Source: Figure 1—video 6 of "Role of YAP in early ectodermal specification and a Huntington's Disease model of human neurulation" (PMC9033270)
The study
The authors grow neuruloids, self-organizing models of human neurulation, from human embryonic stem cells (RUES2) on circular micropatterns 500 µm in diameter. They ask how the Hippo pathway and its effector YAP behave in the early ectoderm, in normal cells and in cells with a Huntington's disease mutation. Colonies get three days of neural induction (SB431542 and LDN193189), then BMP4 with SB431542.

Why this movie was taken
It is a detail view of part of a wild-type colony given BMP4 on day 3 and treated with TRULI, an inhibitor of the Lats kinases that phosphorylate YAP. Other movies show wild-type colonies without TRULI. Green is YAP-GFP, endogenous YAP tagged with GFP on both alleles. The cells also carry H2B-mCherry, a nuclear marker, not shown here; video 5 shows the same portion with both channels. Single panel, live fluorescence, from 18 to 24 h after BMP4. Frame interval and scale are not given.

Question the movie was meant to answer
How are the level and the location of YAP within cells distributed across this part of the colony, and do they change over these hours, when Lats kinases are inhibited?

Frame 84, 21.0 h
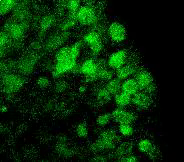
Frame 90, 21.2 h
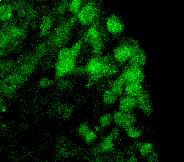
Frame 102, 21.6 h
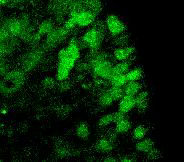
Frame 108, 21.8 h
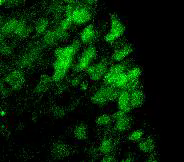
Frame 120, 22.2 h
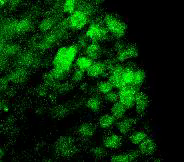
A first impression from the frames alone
A sharp YAP-high/YAP-low boundary emerges inside the colony, not concentric with its edge. Seen: from about 21 h the sector behind the brightest edge cells fills with diffuse YAP-GFP, and by 23-24 h it meets the dark sector across only about one or two cell widths. The boundary runs inward from the edge instead of parallel to it. Known: a BMP signal entering at the edge should give roughly radial zones. Inference: symmetry may be broken around the circumference by local fate clusters, mechanics or cell layering. The very bright cluster sits at the boundary's outer end, so it could organize the boundary or merely mark it.

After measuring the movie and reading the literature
YAP-rich sector predates BMP and grows brighter
In the one TRULI-treated colony filmed, the uneven, sector-like YAP pattern does not appear late: it is visible in the first image of the 24-hour film that follows BMP4 addition, and it then becomes about 1.8 times brighter in the same place.

BMP4 should enter a neuruloid at its edge and give ring-like zones, and the source paper describes YAP that way. The first reader saw a YAP-rich sector meeting a dark one along a line running inward. That line is real in this one TRULI colony. Late in the movie green is 4.5 to 6 times higher above it than below, while the nuclear marker is level. In the parent quadrant the sectors differ about threefold at equal depth, with H2B differing by 9% at most. That argues against tilt or a missing layer, but no z-stack exists, so it cannot be excluded.

The timing does not hold. The movie contains 29 distinct images that match, mirror-reversed, half-hourly time points 19 to 47 of video 4, so it covers about 10 to 24 h, not 18 to 24 h. In video 4, which starts just after BMP4, the bright-to-dark fold is 2.6 at the first time point and 2.9 at the end, and the boundary stays at 201-209 degrees. Both sectors dim slightly, then rise about 1.8-fold overall; the absolute difference doubles, which makes the boundary look as if it emerges. No steady sharpening was measurable.

At this colony's rim the same sectors go from 3.9-fold apart to about 1.3. So the edge evens out while the unevenness one step inward remains. This contrast is clear in 1 of 3 colonies only: in HD the edge gain follows its early level (r 0.84), and in WT inner unevenness falls too.

Inner YAP is non-concentric in 3 of 3 colonies, and each early profile resembles its own final one (r 0.71, 0.69, 0.89). Comparisons between colonies are lower (0.05 to 0.61), though the highest beats its null, so some shared shading is possible. Inner gain follows early level in 2 of 3 (TRULI, HD), not in WT. With one quadrant per condition neither TRULI nor the mutation can be credited.

The paper's pictures suggest the asymmetry can precede BMP4: a day-2 to day-3 colony is lopsided, and a day-4 colony without BMP4 is patchy. These are other colonies. The passages read discuss only radial averages. In micropatterned mouse cells, local density and culture history bias non-radial patterns.

My reading, an inference: neural induction leaves an uneven YAP level that persists under BMP4. The bright cluster was not traced back, so whether it marks or made the boundary is open. No fate marker was imaged.

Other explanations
1) Late symmetry breaking (first reader). For: the absolute difference doubles and inner CV rises (0.25 to 0.38). Against: fold and angle are set from the first time point. Probability 0.07.
2) The very bright cluster organizes the boundary. I did not trace the cluster back; bright green cells stand near this place in the first images of video 4 and of the main movie, so the two cannot be separated in time. One cluster only. Against only its late brightening as the start. Probability 0.12.
3) Tilt, fold or second layer. Against: H2B fold 0.99-1.09 across the sectors, similar blob counts (28-37 vs 26-34) and sharpness (the detector was crude). For: no z-stack; cytoplasmic YAP may sit at another height than nuclei. Probability 0.2.
4) Fixed green shading. For: all three quadrants dim towards 182-200 deg, and TRULI-early against WT-final gives r 0.61, above its shift-null maximum of 0.54. Against: other cross-movie r 0.05-0.45, own-colony r higher in every case (0.69-0.89), and the TRULI edge band becomes nearly even in the same sectors. Probability 0.08.
5) Drift into view. Against: colony-centred coordinates; fitted centre moves about 10 px in video 4. Probability 0.03.
6) Long-lived bright cells or clones. Not excluded; 30-40th percentile profiles persist too, so not just a few bright cells.

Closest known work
Nearest opened: PMC6176930 (passages): mouse ES cells on micropatterns; local density guides where brachyury-positive cells sit, often on one side only on ellipses, and culture history matters. Same: local tissue state biases a non-radial pattern. Differs: brachyury, mouse, no YAP, no BMP4 step. 
PMC9033270 (source, opened): BMP4-dependent rim of YAP, radial averages; density lowers nuclear YAP. Differs: no angular or time-of-origin analysis.
Left as new: that inner angular YAP unevenness is present at the start of the BMP4 film and persists for 24 h, 3 of 3 colonies.
PMC5769627 (search opening only): BMP4 gives a radial pSMAD1 gradient, the concentric expectation. PMC10369253 (search opening only): symmetry breaking in micropatterned human cells, spinal cord organoids. PMC10616176 (search opening only): optogenetic YAP level and timing decoded by stem cells.

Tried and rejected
Detail-movie width fit: erratic (10-132 px). Quadrant width: 13-33 px, no trend. Blob diameter as nuclear size: stuck at the detector's lower limit, discarded. Cross-movie shading test: mostly weak, but TRULI-early vs WT-final 0.61 exceeds its null; the shift null is loose for smooth profiles (maxima up to 0.82). Proportional amplification as a rule: fails in WT (-0.09). Rim override as a rule: edge CV ends lower in 3 of 3 (0.39-0.21, 0.50-0.33, 0.33-0.24), but HD first rises to 0.46, HD edge keeps its early pattern (r 0.89, increment r 0.84), and WT edge r is 0.61. Early WT green is very low (inner block means 8-24), so its early profile is noisy. Exact one-to-one frame match has ties at a few steps. Searches found no angular YAP prepattern in human micropatterned ectoderm, but cover titles and abstracts only.

